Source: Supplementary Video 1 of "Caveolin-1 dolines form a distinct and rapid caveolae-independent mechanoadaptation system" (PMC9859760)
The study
The authors use mouse embryonic fibroblasts (MEFs) lacking PTRF (cavin-1), alone or re-expressing either PTRF or caveolin-1 (Cav1), to ask what Cav1 does in cell mechanics with and without caveolae.

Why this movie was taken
It is an example of the optical stretcher measurement, used to compare deformability between genotypes. Two opposed optical fibres, perpendicular to a square glass capillary, form a dual-beam 1,064 nm laser trap. Suspended cells in PBS flow in, are held in the trap, then exposed to optical stress for 10 s, at room temperature. Single panel, phase contrast, 40× objective; no fluorescent marker. The green outline is not explained; it is probably the contour from the software that tracks cell shape. Length along the major axis, relative to the initial trapping period, gives strain. Not stated: genotype of this cell, frame interval, scale, and when the laser stress starts and stops.

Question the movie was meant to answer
What happens to the shape of a suspended cell over time in the optical stretcher?

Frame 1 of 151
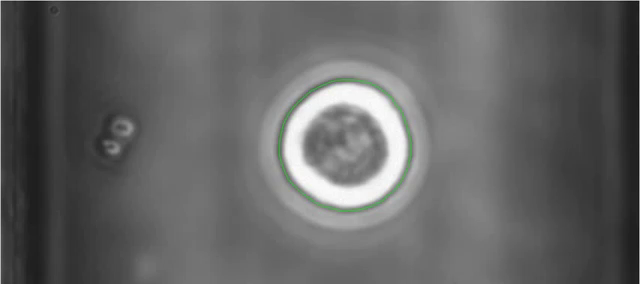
A suspended fibroblast, detached from any substrate, has rounded up because it has lost the adhesions and stress fibres that would spread it. In such cells, shape is set mainly by the actomyosin cortex under the plasma membrane, whose contractile tension pulls the surface toward a sphere, while the cytoplasm, intermediate filaments and nucleus resist deformation from within. Caveolae, membrane pits built from Cav1 and PTRF, can flatten to release membrane under tension, and Cav1 may also act outside them; the study separates these roles, but this cell's genotype is not given.

The two opposed beams should run from one capillary wall to the other. Light gains momentum as it enters and leaves the cell, so both surfaces are pulled outward along that axis. At low power this holds the cell; at higher power it stretches it, and the strain over time reports how elastic and how viscous the cell is.

Here the cell is intact and essentially unstrained: its traced outline is nearly circular, about equally long along and across the expected beam axis. The mottled centre probably contains nucleus and organelles, but phase contrast of a thick round cell makes the broad bright rim an unreliable measure of cortex thickness. It is probably in the initial trapping period, though one frame cannot prove that.

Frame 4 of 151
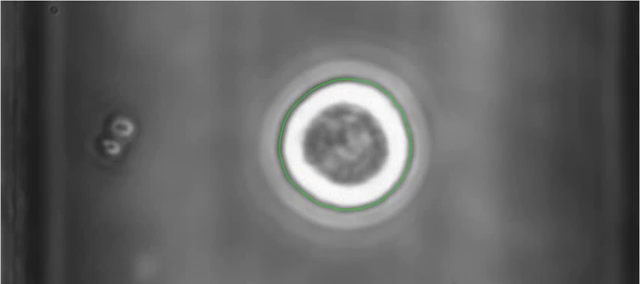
The cell holds its shape: its outline stays nearly circular, with no lengthening along the expected beam axis beyond the flicker of the tracing. The mottled pattern inside keeps the same arrangement and orientation, so the cell is neither rolling nor drifting appreciably, and its contents are not visibly rearranging. That fits a cell held steadily at low trapping power, where any outward optical pull is too weak to deform it measurably against cortical tension and the resistance of its interior.

These frames probably belong to the resting baseline against which later strain is measured. They cannot exclude a stretching stress that has only just begun, since the frame interval is unknown and a viscoelastic cell takes time to lengthen. Nor does the lack of strain yet say anything about stiffness, or about Cav1 or caveolae, because the load at this moment is not given.

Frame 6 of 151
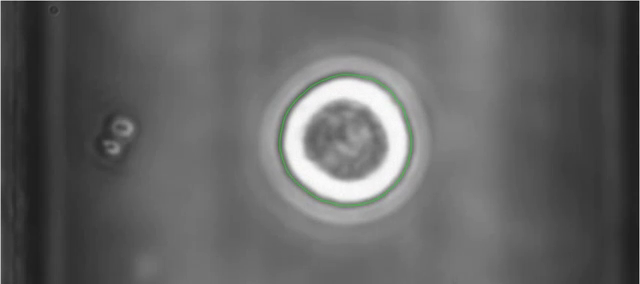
The trap is probably pulling the cell onto the beam axis as laser power begins to rise. The cell shifts along the capillary, across the expected beam axis, by about 3% of its diameter, in the same direction in both steps, while the small particles near the wall stay put. At the same time the medium along the beam axis, on both sides of the cell, becomes very slightly brighter than the medium beside it. Absorbed laser light warms water and lowers its refractive index, so this strip probably reports rising power, though the change so far is barely detectable.

A stronger beam draws a cell toward its brightest line, which fits the direction across the beam; residual flow could still contribute. The outline keeps its length and width, and the mottled interior travels with it in the same orientation, so there is no sign of rolling or of shear rearranging the contents. Translation adds no strain: cortex and interior still hold the resting shape.

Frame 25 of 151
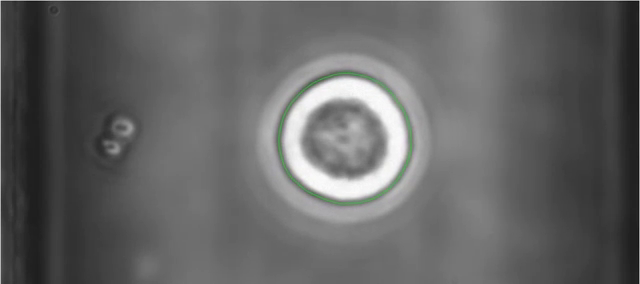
The cell still keeps its resting shape although laser power is probably being raised. The medium along the beam axis brightens steadily on both sides of the cell, while the particles and capillary wall stay still. In other stretchers the temperature in the beam follows laser power within a fraction of a second (PMC6189960), so the gradual rise suggests a ramp rather than one step. The cell reaches the beam axis by about frame 7 and is then held closely there, as a strengthening trap predicts. Its length along that axis and its width change by only about 0.5%, so strain is at most just starting. Cortical tension and interior resist the rising pull, and warming has had little time to soften them.

Meanwhile the pale streak in the mottled centre fades, mostly between frames 9 and 18, and small dark spots and a darker periphery replace it. The cell has probably rolled slightly or moved in depth as it settled into the beam. Simple rotation within the image plane fits less well, because the flattened edge of the central region stays on the same side. Organelle movement could also contribute.

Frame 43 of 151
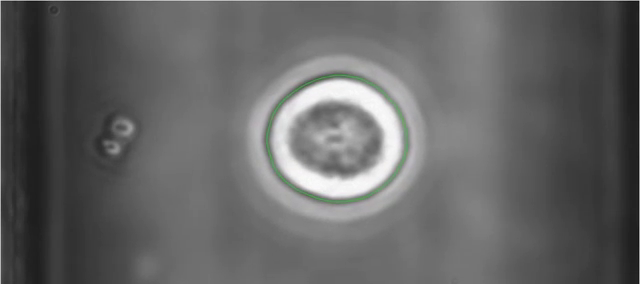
The cell is now stretching along the beam axis. Lengthening becomes clear from about frame 27, just as the brightening of the medium along that axis levels off, so laser power has probably reached its stretching value. By frame 43 the cell is about 5.5% longer than at frame 25 and about 3.5% narrower. That combination is close to what constant volume predicts, so the cell is being deformed rather than swelling. The gradual rise without a plateau suggests viscoelastic creep: cortical crosslinks and the cytoplasm probably yield and rearrange under sustained load. Laser heating probably helps, since suspended cells become more compliant and fluid-like when warmed (PMC3982451).

The mottled interior elongates along the same axis while keeping its pattern, so load reaches the cell's contents and rolling alone cannot explain the change. The cell also shifts toward one fibre by about 6% of its diameter, probably through slight beam imbalance. Such mild ovalization needs very little extra surface area, which membrane folds could supply; caveolar flattening cannot be inferred.

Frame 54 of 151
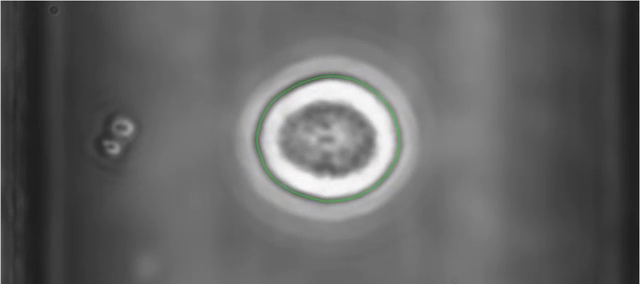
The cell is still creeping under the load, but more slowly. Its length along the beam axis grows by a further 2% or so, bringing it to nearly 8% beyond frame 25, while its width falls by about 1%. The average creep rate is roughly 0.2% per frame, compared with 0.3% in the previous interval. An early extension followed by slower creep is typical of a viscoelastic cell under sustained stress: elastic elements in the cortex and interior probably take up more of the load, while crosslinker turnover and cytoplasmic flow allow the remaining lengthening. Full laser power is probably still on, since the medium along the beam axis stays bright and there is no recoil.

The mottled interior lengthens too and largely keeps its pattern, so the cell's contents deform with its surface. The whole cell also slides along the beam axis by about 6% of its length, mostly after frame 50, toward the fibre on the side of the stationary particles. This is probably a force imbalance between the beams, and it adds no strain by itself.

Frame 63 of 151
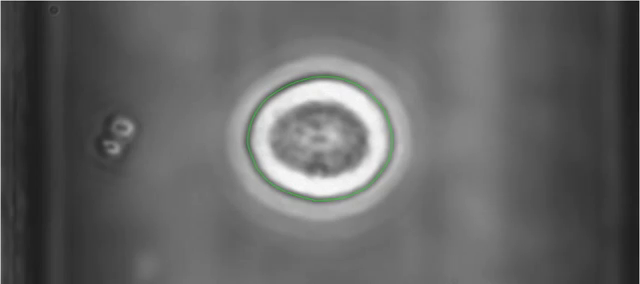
The cell keeps creeping under load, a little more slowly. Its length along the beam axis gains about 1.5%, reaching just over 9% beyond frame 25, and its width loses nearly 1%. The change is small but accumulates steadily in one direction, at roughly 0.16% per frame, so it is yielding rather than tracing flicker, and no plateau has been reached. More of the load is probably carried by strained elastic elements in the cortex and interior, with the remaining creep set by crosslinker turnover and cytoplasmic flow. The medium along the beam axis stays bright and the cell does not recoil, so full laser power is probably still on.

The dark central spots keep their arrangement and a notch becomes clearer at the edge of the mottled region, so the contents move with the surface without visible flow or large rolling. The whole cell continues sliding toward the fibre on the particles' side, by another 6% of its length, while the particles stay put. This is consistent with a net force, probably from unequal beams, that is separate from the strain.

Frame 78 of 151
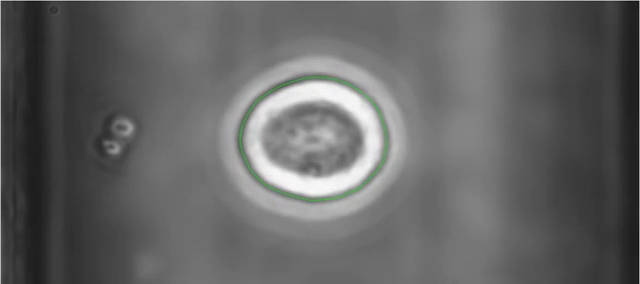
The cell is still creeping under load, more slowly again. Its length along the beam axis grows by about another 1.5–2%, leaving it about 11% longer than at frame 25, while its width falls by less than 1%, to nearly 6% below it. The rate drops to about 0.1% per frame by the end of the interval, but the lengthening has not clearly stopped. The medium along the beam axis stays bright and there is no recoil, so full power is probably still on. Slow crosslinker turnover in the cortex and interior probably sets this residual creep.

The mottled interior appears to lengthen somewhat more than the outline, although its blurred edge and a small focus change make that uncertain. The notch at its edge resolves into a dark ring, probably a vesicle or other organelle brought into focus by a slight roll or depth shift.

The cell slides another 4–5% of its length toward the same fibre, then essentially stops by about frame 73. The axial forces have probably come into balance there, while the cell stays stretched.

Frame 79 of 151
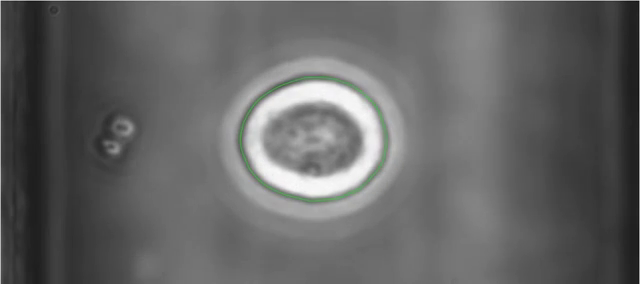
The stretching load has probably just been cut, while the cell still holds its stretched shape. In this single frame the medium along the beam axis dims abruptly on both sides of the cell, losing nearly all the brightness it gained before stretching began. The band runs from wall to wall along the beams and the particles stay still, so a stage movement or a general lamp change fits poorly. The likely cause is laser power falling to a lower, trapping level, with the water cooling at once; in other stretchers temperature settles within a fraction of a second of a power change (PMC6189960).

The traced length stays about 11% above frame 25, and width and position hardly move. The most rapid elastic recoil would be expected as soon as the pull weakens, so its absence within one frame suggests that viscous resistance delays it or that little strain is stored elastically. The dark central region shrinks by about 2% in both length and width. Equal shrinkage in both directions is probably optical, from loss of the warm medium, rather than the contents contracting.

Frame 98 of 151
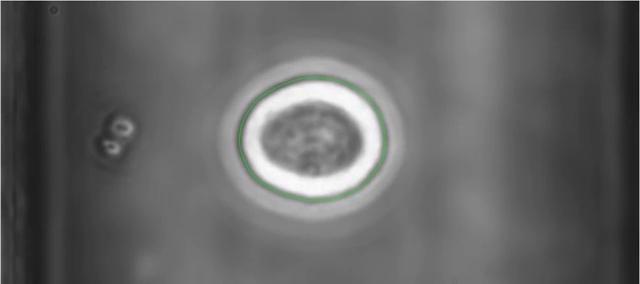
The cell neither creeps nor recoils after the probable cut in power. Across these frames its length along the beam axis stays at about 11% above frame 25, within about 0.5%, and its width stays about 5.5% below it. The medium along the beam axis remains dim. Creep that was still running at about 0.1% per frame just before the dimming has stopped, and continuing at its earlier slowing pace would have added about 1% more by now. An abrupt stop is easier to explain by removal of the driving stress than by gradual approach to a balance.

The missing recoil is more surprising: other stretched cells partly recover when power returns to the trapping level (PMC6189960). Here most of the strain is probably viscous or plastic, from crosslinkers that let go and rebound in new positions, and rapid cooling may slow any return. A residual pull could also help hold the shape.

The cell also jitters slightly more across the beam axis, as expected in a weaker trap, but stays where its slide ended. The mottled interior keeps its arrangement, while the ring-like organelle loses some contrast, probably through a slight roll, depth shift or its own movement.

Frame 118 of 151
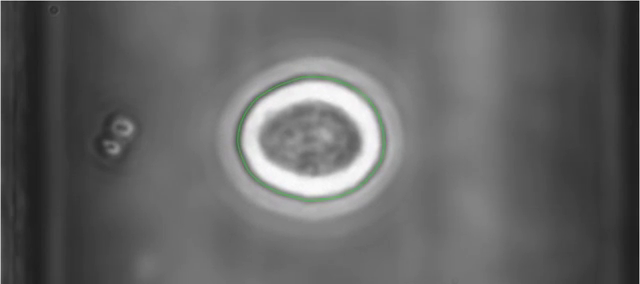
The cell holds its stretched shape, with no measurable creep or recoil. Its length along the beam axis stays within about 0.5% of its level at frame 98 and its width is unchanged, so it remains about 11% longer than at frame 25. The medium along the beam axis is still dim, so the stretching power has probably stayed off. A second interval of similar length without shortening makes a slow elastic return less likely, and favours a deformation that the cortex and interior have largely locked in, probably by crosslinker rebinding during the stretch. The cortical tension that rounds suspended cells is evidently too weak, or works too slowly here, to restore the sphere.

The mottled interior keeps its arrangement and elongation, so the contents remain deformed along with the surface, without visible flow. The ring-like organelle at its lower contrast stays in place. By frame 118 the cell sits about 1% of its length closer to the particles, a drift so small and slow that it fits a cell held loosely in a weak trap rather than a resumed slide.

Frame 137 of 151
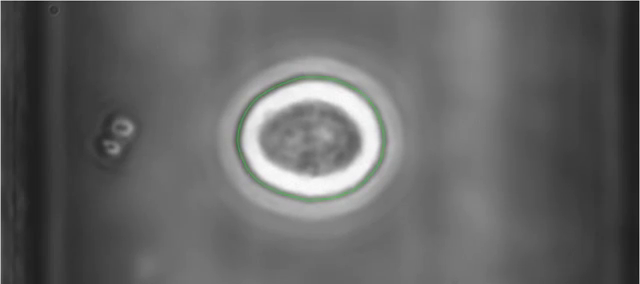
The cell keeps its stretched shape for a third interval of similar length, with no creep or recoil: its length along the beam axis and its width stay within about 0.5%, so it remains about 11% longer than at frame 25. The slow approach to the particles goes on briefly, to about frame 129, then turns back, never exceeding about 1% of the cell's length. Such wandering fits weak trapping, with no sustained net force.

Because the medium along the beam axis stays dim, the simplest reading is that the stretching stress is gone and the deformation has become largely permanent on this time scale, through viscous or plastic yielding of the cortex and interior. The movie does not display the laser power itself, so a reduced load that still helps to hold the shape cannot be excluded.

The mottled interior stays elongated in the same orientation. The ring-like organelle blurs a little further and a dark patch near the opposite-fibre end becomes slightly more distinct, probably through a tiny roll, focus shift or local organelle movement rather than bulk flow.

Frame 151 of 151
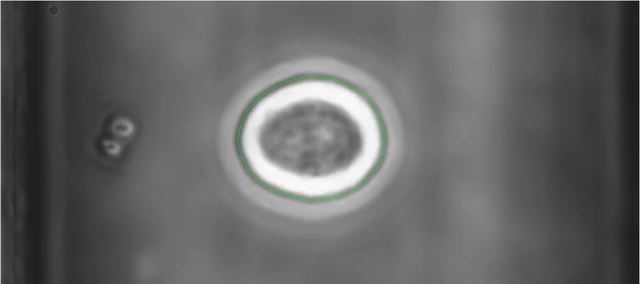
The cell ends the movie still stretched, with no measurable creep or recoil: its length along the beam axis and its width stay within about 0.5%, about 11% longer and 5.5% narrower than at frame 25. Its mottled interior also keeps its elongation and arrangement, so the contents stay deformed with the surface and the cell is not rolling.

Across the movie, the suspended cell goes from near-circular to a mild oval. It lengthens from about frame 27, ever more slowly, and stops when the medium along the beam axis dims at frame 79. That is viscoelastic creep under load, probably through crosslinker turnover and cytoplasmic flow.

The recording therefore probably includes release of the high power, followed by 72 frames without visible recovery. If so, most of this cell's strain is viscous or plastic rather than stored elastically, unlike the partial recovery usually seen in stretchers (PMC6189960). The evidence for release is indirect, because the power is not displayed. One cell of unstated genotype cannot show what Cav1 or caveolae contribute.

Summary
A suspended fibroblast has no adhesions to spread it, so cortical tension rounds it up while cytoplasm, filaments and nucleus resist deformation from within. Two opposed laser beams pull its surface outward along their shared axis. At about frames 4–7 the cell is drawn onto the beam axis, and the medium along that axis begins to brighten, probably because rising laser power warms it. The brightening levels off near frames 27–31, and from about frame 27 the cell lengthens along the beam axis. It is 5.5% longer than at frame 25 by frame 43, just over 9% by frame 63 and about 11% by frame 78, when it is nearly 6% narrower. This ever-slower yielding is viscoelastic creep, probably through crosslinker turnover and cytoplasmic flow, and the interior elongates with the surface. Meanwhile the whole cell slides toward one fibre until about frame 73, probably through unequal beam forces, which adds no strain by itself. At frame 79 the medium along the beam axis abruptly dims, probably because power drops. Creep stops there, but the cell does not recoil through frame 151.

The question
The suspended cell changes from near-circular to a mild oval, elongating along the beam axis and narrowing across it, then keeps that shape. Frames 1–25 show the resting shape, with power probably rising from about frame 5. Frames 27–78 show slowing creep to about 11% strain. Frames 79–151 probably show the cell after the load falls, with no measurable recovery. Laser power is not displayed: its timing is inferred from the medium along the beam axis, the arrest of creep and slightly greater jitter across the axis afterwards. If the inference is right, this cell's strain is mostly viscous or plastic. The stress is not stated, so the movie gives no stiffness, and one cell of unknown genotype says nothing about Cav1.

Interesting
First, the cell shows no recoil over 72 frames after the probable power drop, whereas stretched cells usually recover partly (PMC6189960). Warming makes suspended cells more compliant and fluid-like (PMC3982451), so heat and load together may let the cytoskeleton flow, and cooling may then set the new shape. A residual load is the main alternative. Confidence is moderate that power dropped and low for the mechanism. Recording laser power, varying temperature at fixed stress and following release for longer would test it.

Second, length and width change nearly as constant volume predicts, assuming the cell is symmetrical about the beam axis, and no blebs are visible. So mild an oval needs only about 0.5% more surface than a sphere, which folds could probably supply without caveolar flattening. Confidence is moderate. Membrane-tension probes and cavin-1 imaging in stretched cells with caveolae would test it.

Third, the mottled interior lengthens by about 20%, proportionally more than the outline. The nucleus or central cytoplasm could be deforming strongly. Confidence is low: both lengthen by a similar absolute amount, as expected if an optical rim of fixed width hides the periphery, and the interior's apparent size also changes when the medium dims. Labelling nucleus and membrane during stretching would test this.

